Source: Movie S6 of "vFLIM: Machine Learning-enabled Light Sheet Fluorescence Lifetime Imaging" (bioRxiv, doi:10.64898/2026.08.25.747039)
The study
The authors build a light sheet microscope that measures fluorescence lifetime (how long a dye stays excited before emitting) in volumes over time, with a machine learning model that computes the lifetime at each pixel. They test it on beads, zebrafish larvae and fly embryos.

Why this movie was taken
It is the test on fast functional imaging. A live 4 dpf zebrafish larva, immobilised with α-bungarotoxin and mounted in agarose, expresses the calcium sensor WHaloCaMP1a-EGFP (elavl3 promoter, nuclear export signal), labelled with JF552 dye and excited at 560 nm. No stimulus is described. The sensor's lifetime is longer when it binds calcium. The two upper panels are cropped single planes of the optic tectum, z = 0 and z = 12 µm, from volumes of 5 planes spaced 4 µm apart. Colour is lifetime, not brightness: dark purple 3.0 ns to pale yellow 4.5 ns. The plot below draws the mean lifetime (line) and standard deviation (shading) in the blue and orange boxes. One volume per 1.04 s, for about 2 min. Scale bars 10 µm.

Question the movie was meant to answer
How does the sensor's lifetime behave over time at different depths of the tectum, and can this imaging follow it?

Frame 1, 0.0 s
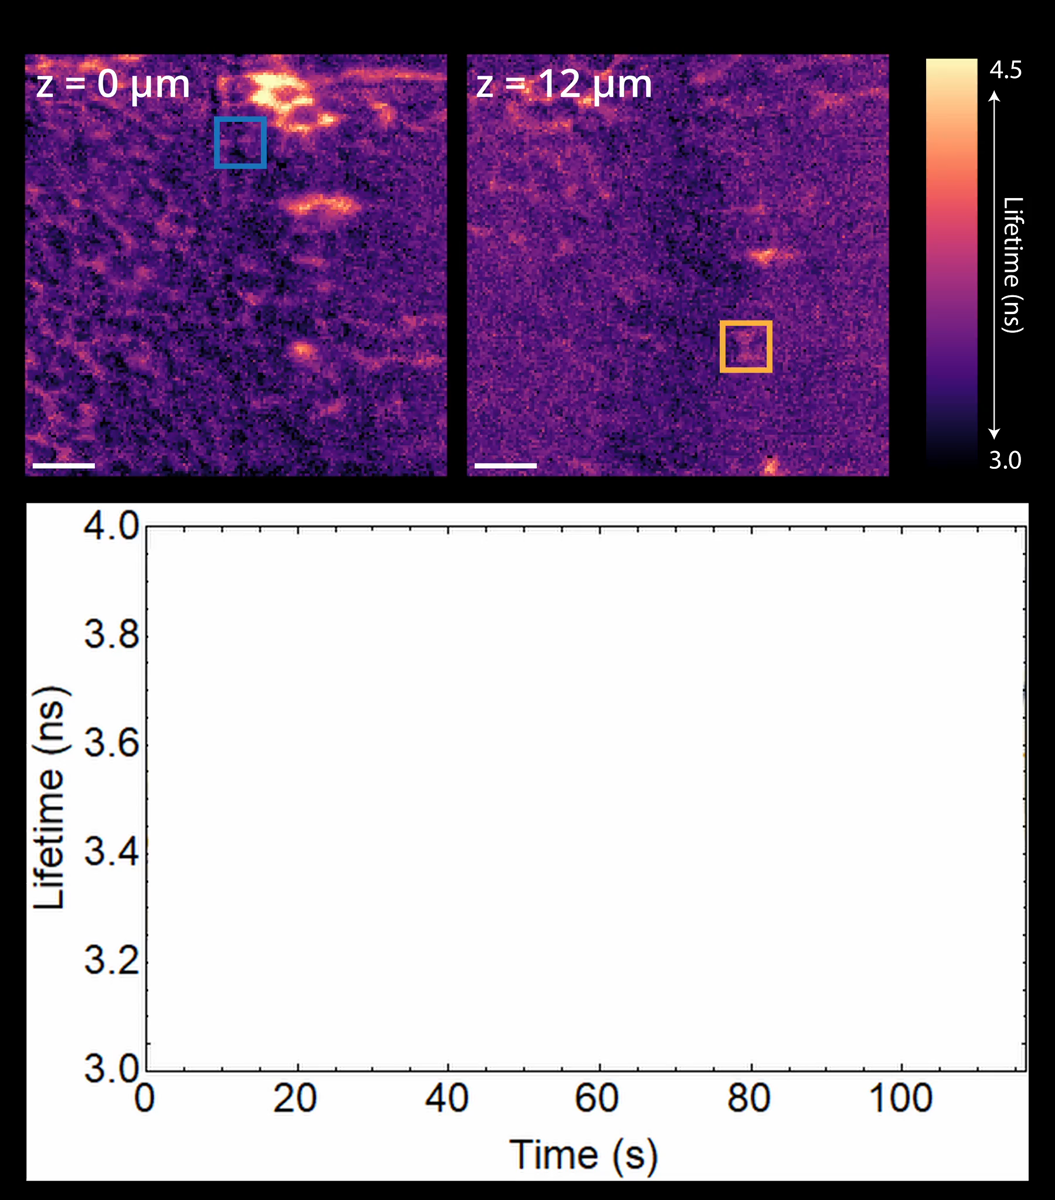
The optic tectum, the larva's main visual centre, packs small neuronal cell bodies beside a neuropil of dendrites and axons. When a neuron fires, calcium enters through voltage-gated channels, then pumps and exchangers clear it over roughly a second or more. WHaloCaMP1a reports this: at rest, a tryptophan quenches the bound JF552 by electron transfer; calcium-bound calmodulin changes shape and relieves the quenching, so lifetime lengthens. Lifetime should depend little on how much sensor a cell makes. α-Bungarotoxin blocks acetylcholine receptors in muscle, so the fish is still while its brain can remain active. With no stimulus described, the recording probes spontaneous calcium changes at two depths.

Most of the tissue now sits toward the short-lifetime end, consistent with low resting calcium. In the z = 0 plane a fine mesh surrounds darker, cell-sized centres, as expected if the export signal confines sensor to thin cytoplasm around nuclei. A cluster with ring-like outlines, an elongated patch and a small spot have much longer lifetimes, as do isolated spots at 12 µm. These may be high-calcium neurons, but one frame cannot exclude unhealthy cells, autofluorescence or dye outside the sensor. The blue-boxed region is low, the orange one contains a slightly raised structure, and neither trace has begun.

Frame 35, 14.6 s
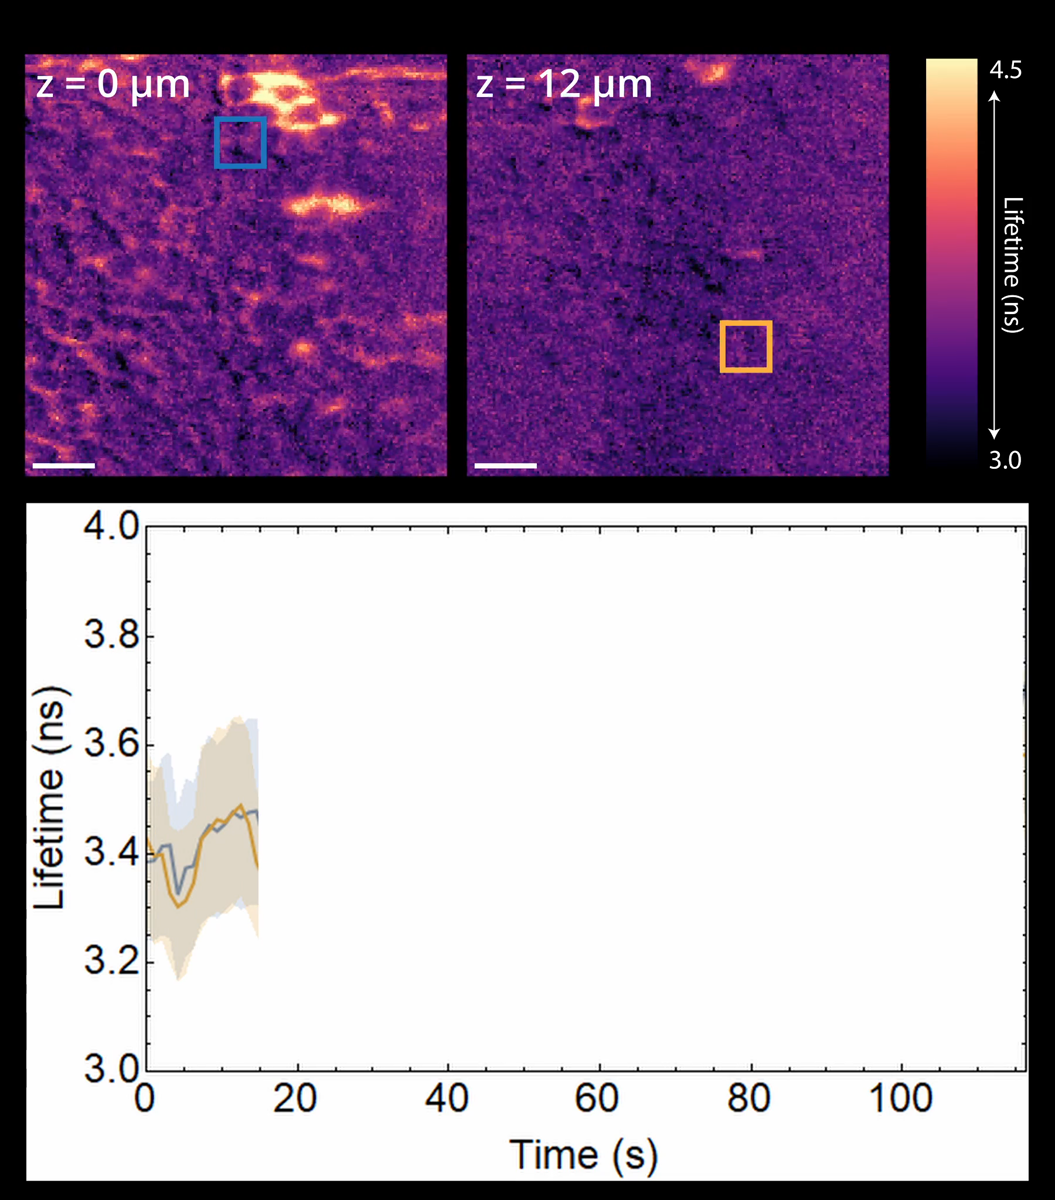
Lifetime lengthens modestly at both depths: after dipping to about 3.3 ns near 4 s, both boxed regions climb to almost 3.5 ns by 12 s. If this is calcium, it could reflect diffuse network activity, with influx briefly outpacing clearance in many cells. A tissue-wide shift in the measurement would look similar, and two boxes rising together cannot separate the two.

The dips probably are not calcium falling. Near 4 s different structures appear in both planes, then the original ones return, which suggests the brain moved slightly along the depth axis despite the muscle block. At 14.6 s the 12 µm plane again loses its structures, including the one in the orange box, and that trace falls to about 3.37 ns; the surface plane keeps its pattern. Motion partway through the volume could explain this.

The ring-outlined cluster stays at the long end of the scale throughout, too sustained for one brief spike transient. The elongated patch lengthens by nearly 0.2 ns within the same section, more than twice as much as the tissue around it. That extra rise is local, so calcium entry there is possible, but it is slow for a single transient, and unhealthy cells or non-sensor signal remain possible for both structures.

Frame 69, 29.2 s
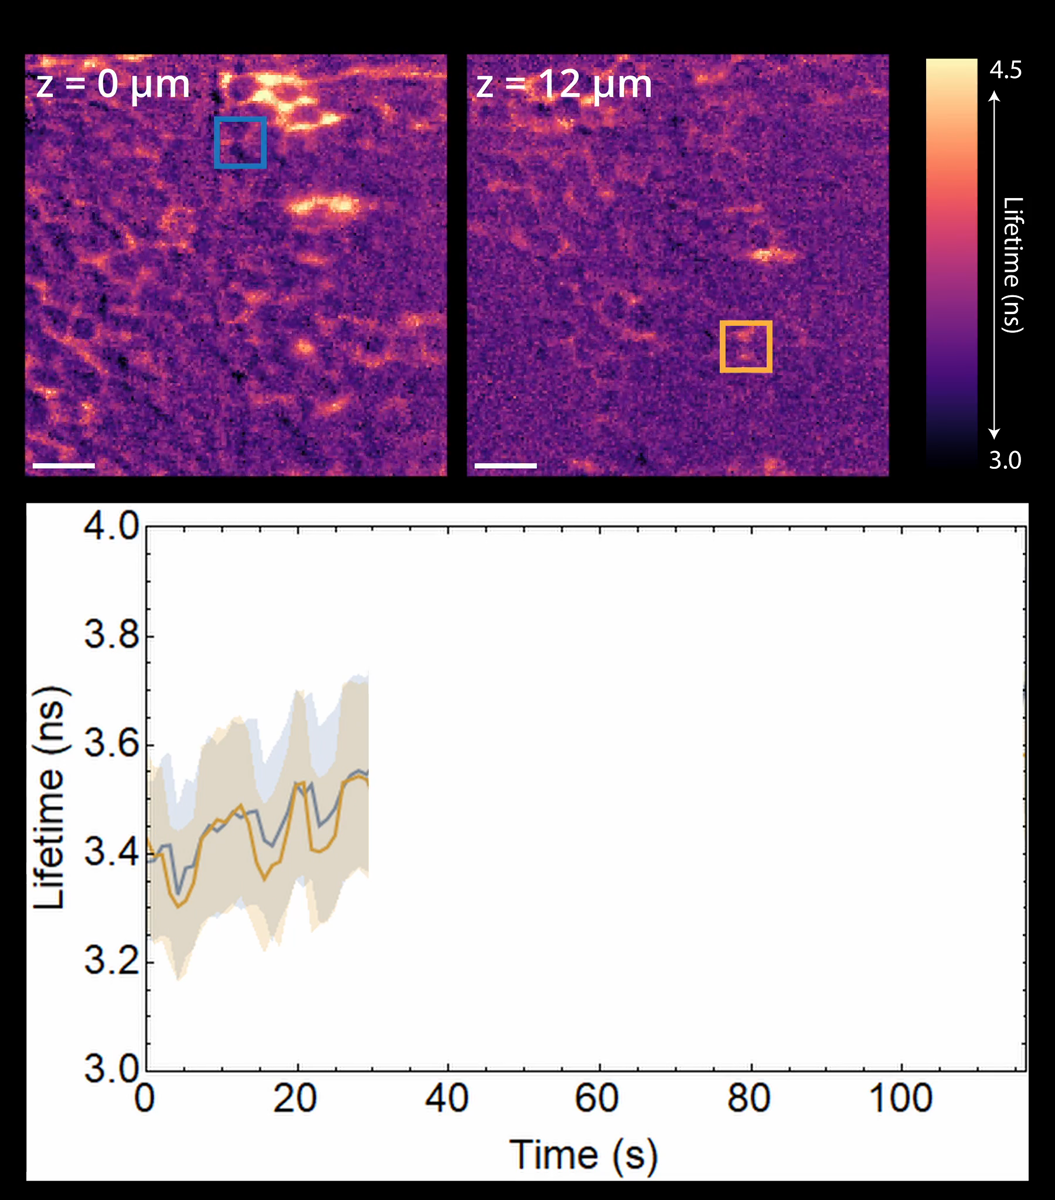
The tectum's average lifetime keeps climbing at both depths, with brief dips superimposed. Peaks rise from just under 3.5 ns to about 3.55 ns, and troughs rise too. Calcium transients from separate neurons would decay and differ between sites, so this shared climb suggests either slowly building calcium across the tissue or a measurement shift, such as dye bleaching changing the balance of sensor and background signal.

The two new dips, near 16 and 23 s, strengthen the motion reading. Each time, neuron outlines in the surface plane switch to a second recurring pattern, while the 12 µm plane loses its structures; both then return. The deeper plane changes first going in and coming back, as expected if the brain shifts between plane exposures. Aliased heartbeat or residual body movement could cause this.

The long-lifetime streak and the structure in the orange box reappear at 12 µm with their surroundings, so their return is not evidence of firing. The ring-outlined cluster stays long.

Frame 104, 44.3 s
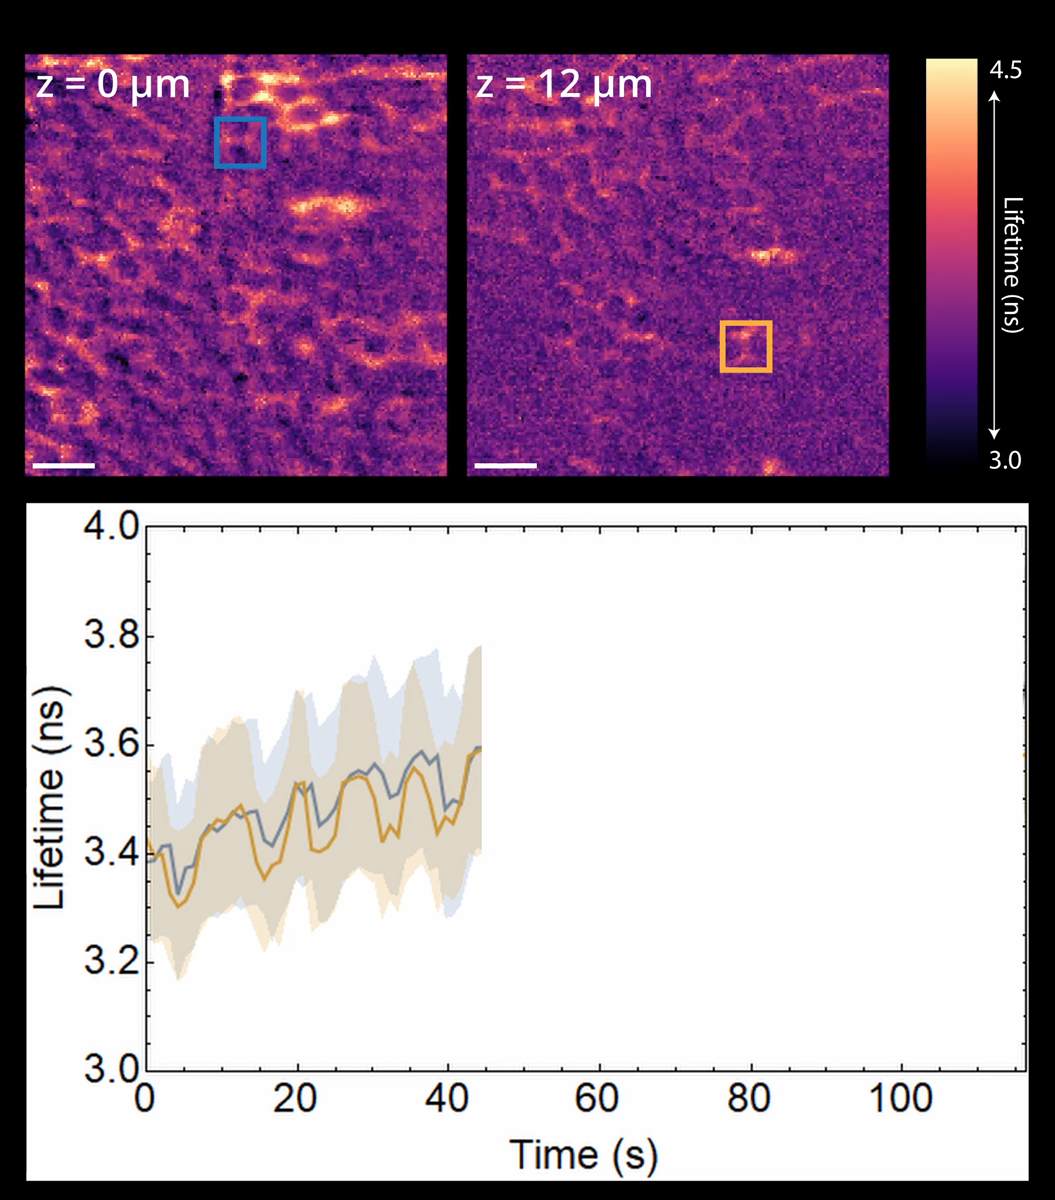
The tectal neurons show no clear separate calcium transients over this interval. What dominates is a repeating displacement of the tissue, with dips near 32 and 39-40 s. Since 16 s the dips have come about every 7-9 s, a regularity that fits a body rhythm better than spontaneous firing. In both dips the 12 µm plane loses its structures and recovers them while the surface plane is still in its alternate pattern.

In the second dip the deeper trace starts falling about 2 s before the surface one. That corrects my earlier idea of a single shift between plane exposures, which should separate the planes by less than one volume. An aliased heartbeat fits better: each plane samples a different phase of the beat, so its slow apparent cycle is offset. This remains a guess, because heart rate was not measured.

With the original pattern back at 44.3 s, both regions reach about 3.6 ns, so the baseline is still climbing, perhaps more slowly. Against that climb, the ring-outlined cluster keeps its outlines but shortens by roughly 0.2 ns, and the elongated patch shortens by about 0.1 ns. Elsewhere in the surface plane a new, fainter rosette of long-lifetime outlines is emerging. One measurement drift shared by the whole field would not move neighbours in opposite directions. Slow calcium decline or bleaching in the brightest structures could.

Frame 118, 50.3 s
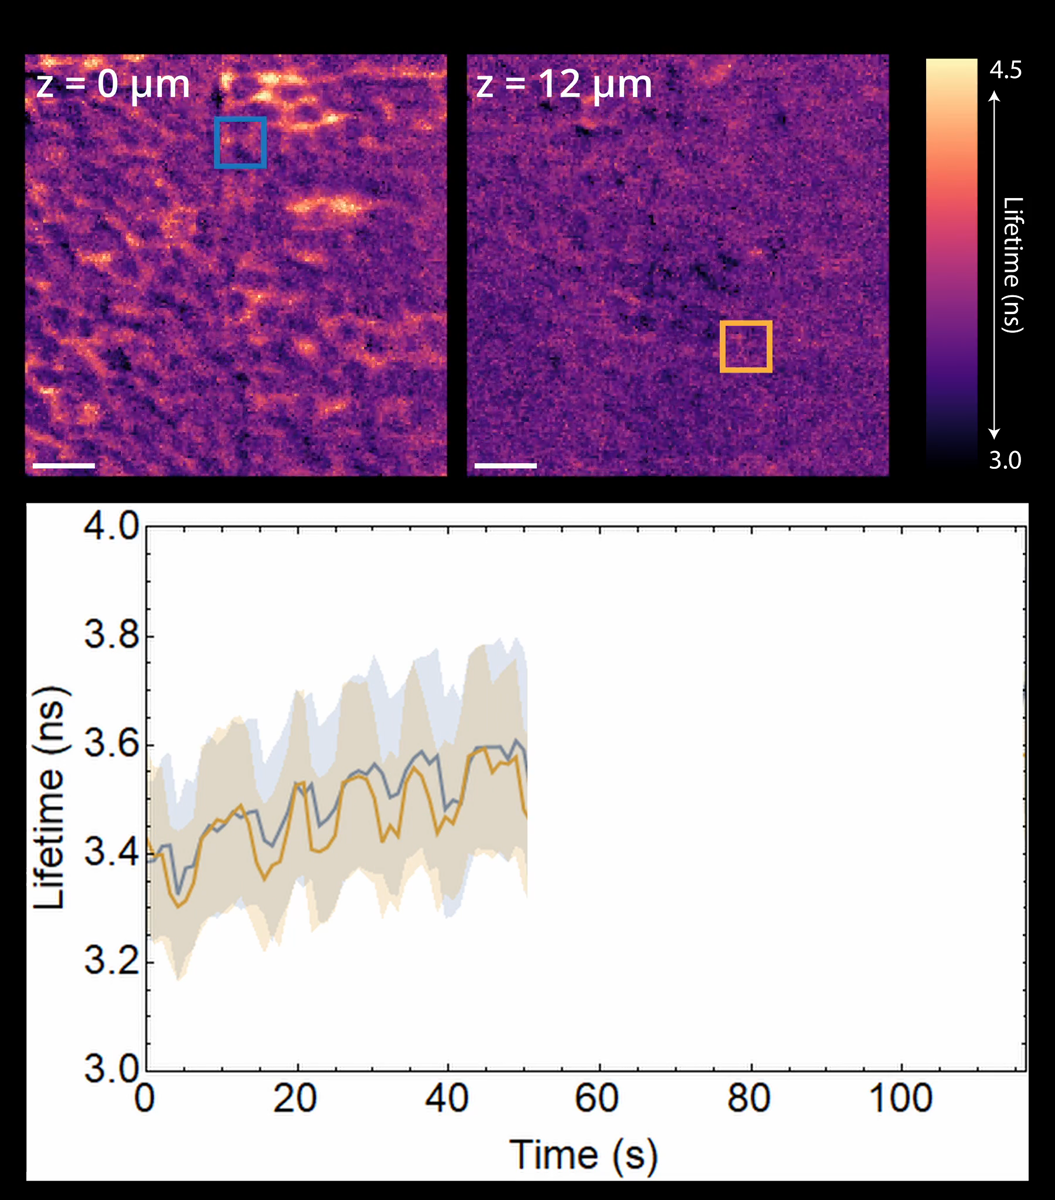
The tectal tissue holds almost still for about 5 s, and its lifetime levels off, with the surface region near 3.6 ns and the deeper one at 3.55-3.6 ns. The same neuron outlines persist at both depths through 49.4 s without an obvious rise and decay in any one cell, so no clear calcium transient stands out. The plateau fits either calcium influx and clearance coming into balance or a measurement drift that is slowing.

The tissue then probably moves again. By 50.3 s the 12 µm plane has lost its ring-like outlines, the streak and the boxed structure together, leaving short-lifetime patches, and its trace falls to about 3.47 ns. A calcium drop would be unlikely to erase all these structures at once. The surface trace also begins to fall, although its outlines still hold, perhaps reflecting a smaller displacement there.

This dip starts roughly 11-12 s after the previous one, so the rhythm is less regular than I suggested. That weakens the heartbeat idea, although aliasing could turn small rate changes into uneven gaps.

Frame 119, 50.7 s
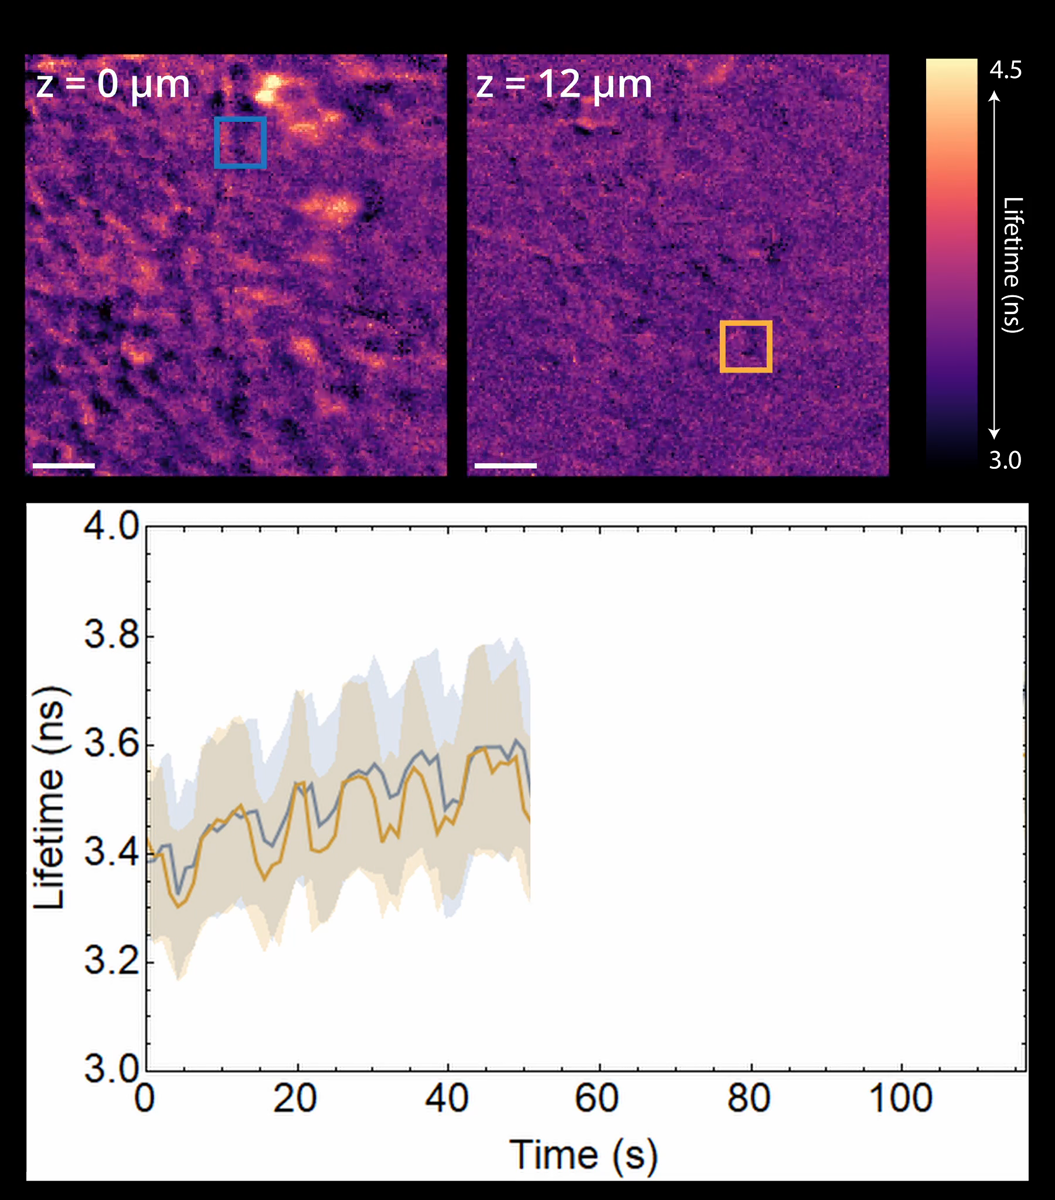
The tectal tissue has now moved in the surface plane too, so the section probably cuts through the neurons at a different depth. Between consecutive volumes the fine cytoplasmic outlines give way together to blurred patches and short-lifetime, cell-sized gaps, and the surface mean falls to about 3.5 ns. Calcium clearance could lower lifetime but would not rearrange outlines across the field in about a second. The gaps may be nuclei or weakly labelled tissue rather than neurons with unusually low calcium.

The 12 µm plane stays nearly featureless, having changed about one volume earlier. I had guessed a smaller displacement at the surface; a delayed one now fits better. For this dip, a single shift between plane exposures could explain the lag, without an aliased heartbeat.

The ring-outlined cluster is replaced by a compact long-lifetime spot and nearby patches, and the elongated patch shortens, so my "stays long" holds for that area rather than for the same cells.

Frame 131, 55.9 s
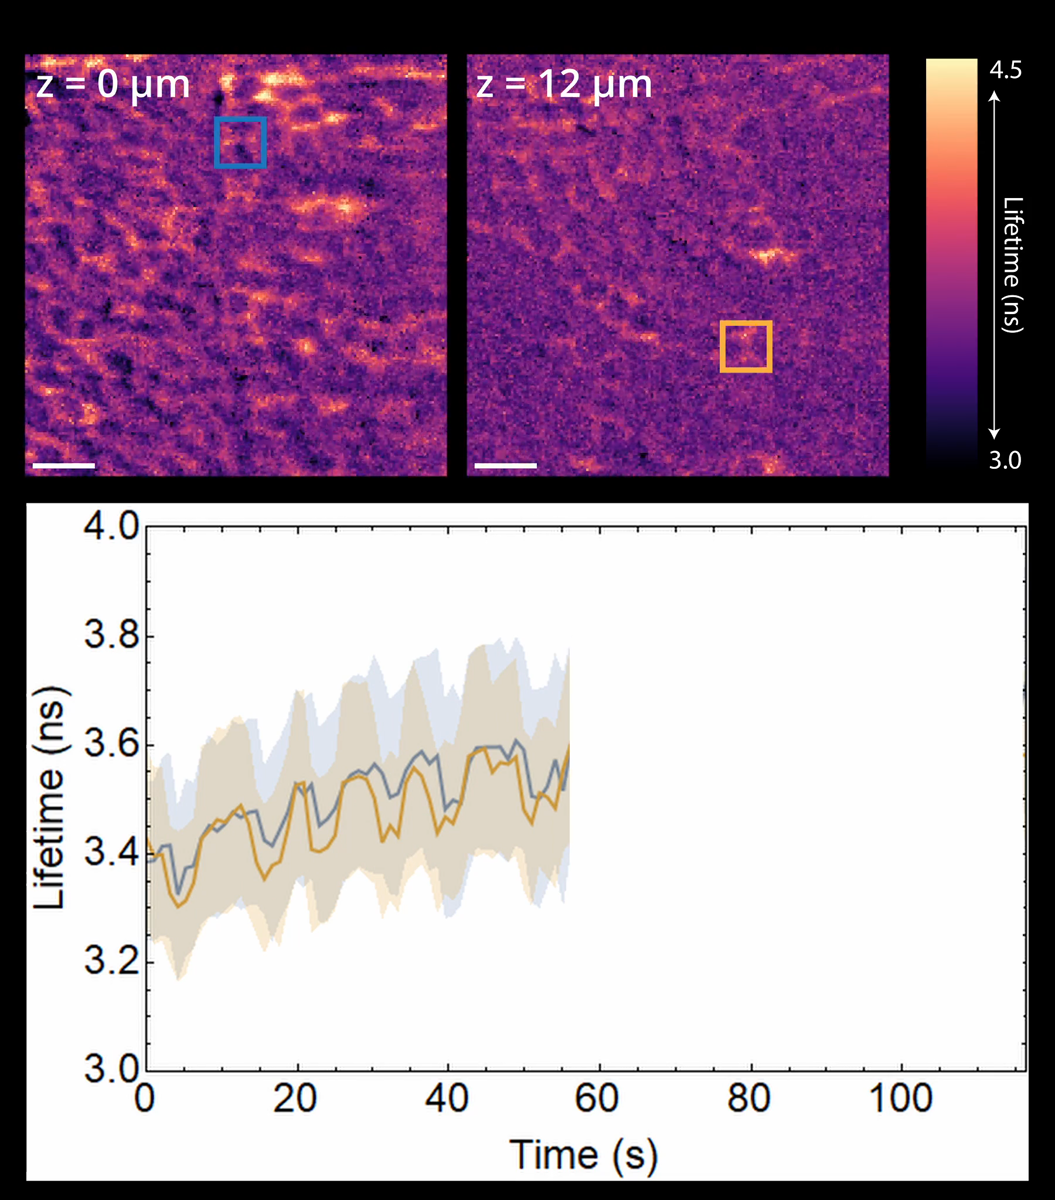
The tectal tissue stays displaced for about 4 s and then swings back, so the lifetime recovery to about 3.6 ns in both regions is better explained by returning structures than by a burst of calcium entry. At 12 µm the streak and the signal in the orange box begin to reappear together at 55.0 s, while the surface still shows its alternate pattern. By 55.9 s finer cytoplasmic outlines and the longer form of the elongated patch are back at the surface too.

The return is uneven. Near 54 s the surface lifetime rises and its short-lifetime gaps soften, then both reverse for one volume, while the deeper trace moves the opposite way. A tissue-wide calcium change or measurement drift would push both depths the same way. My single-shift explanation for this dip was therefore too simple: the tissue probably wobbles, and each plane catches a different phase.

The recovered level only matches the earlier plateau, which fits a slowing climb. No neuron shows a separable calcium transient.

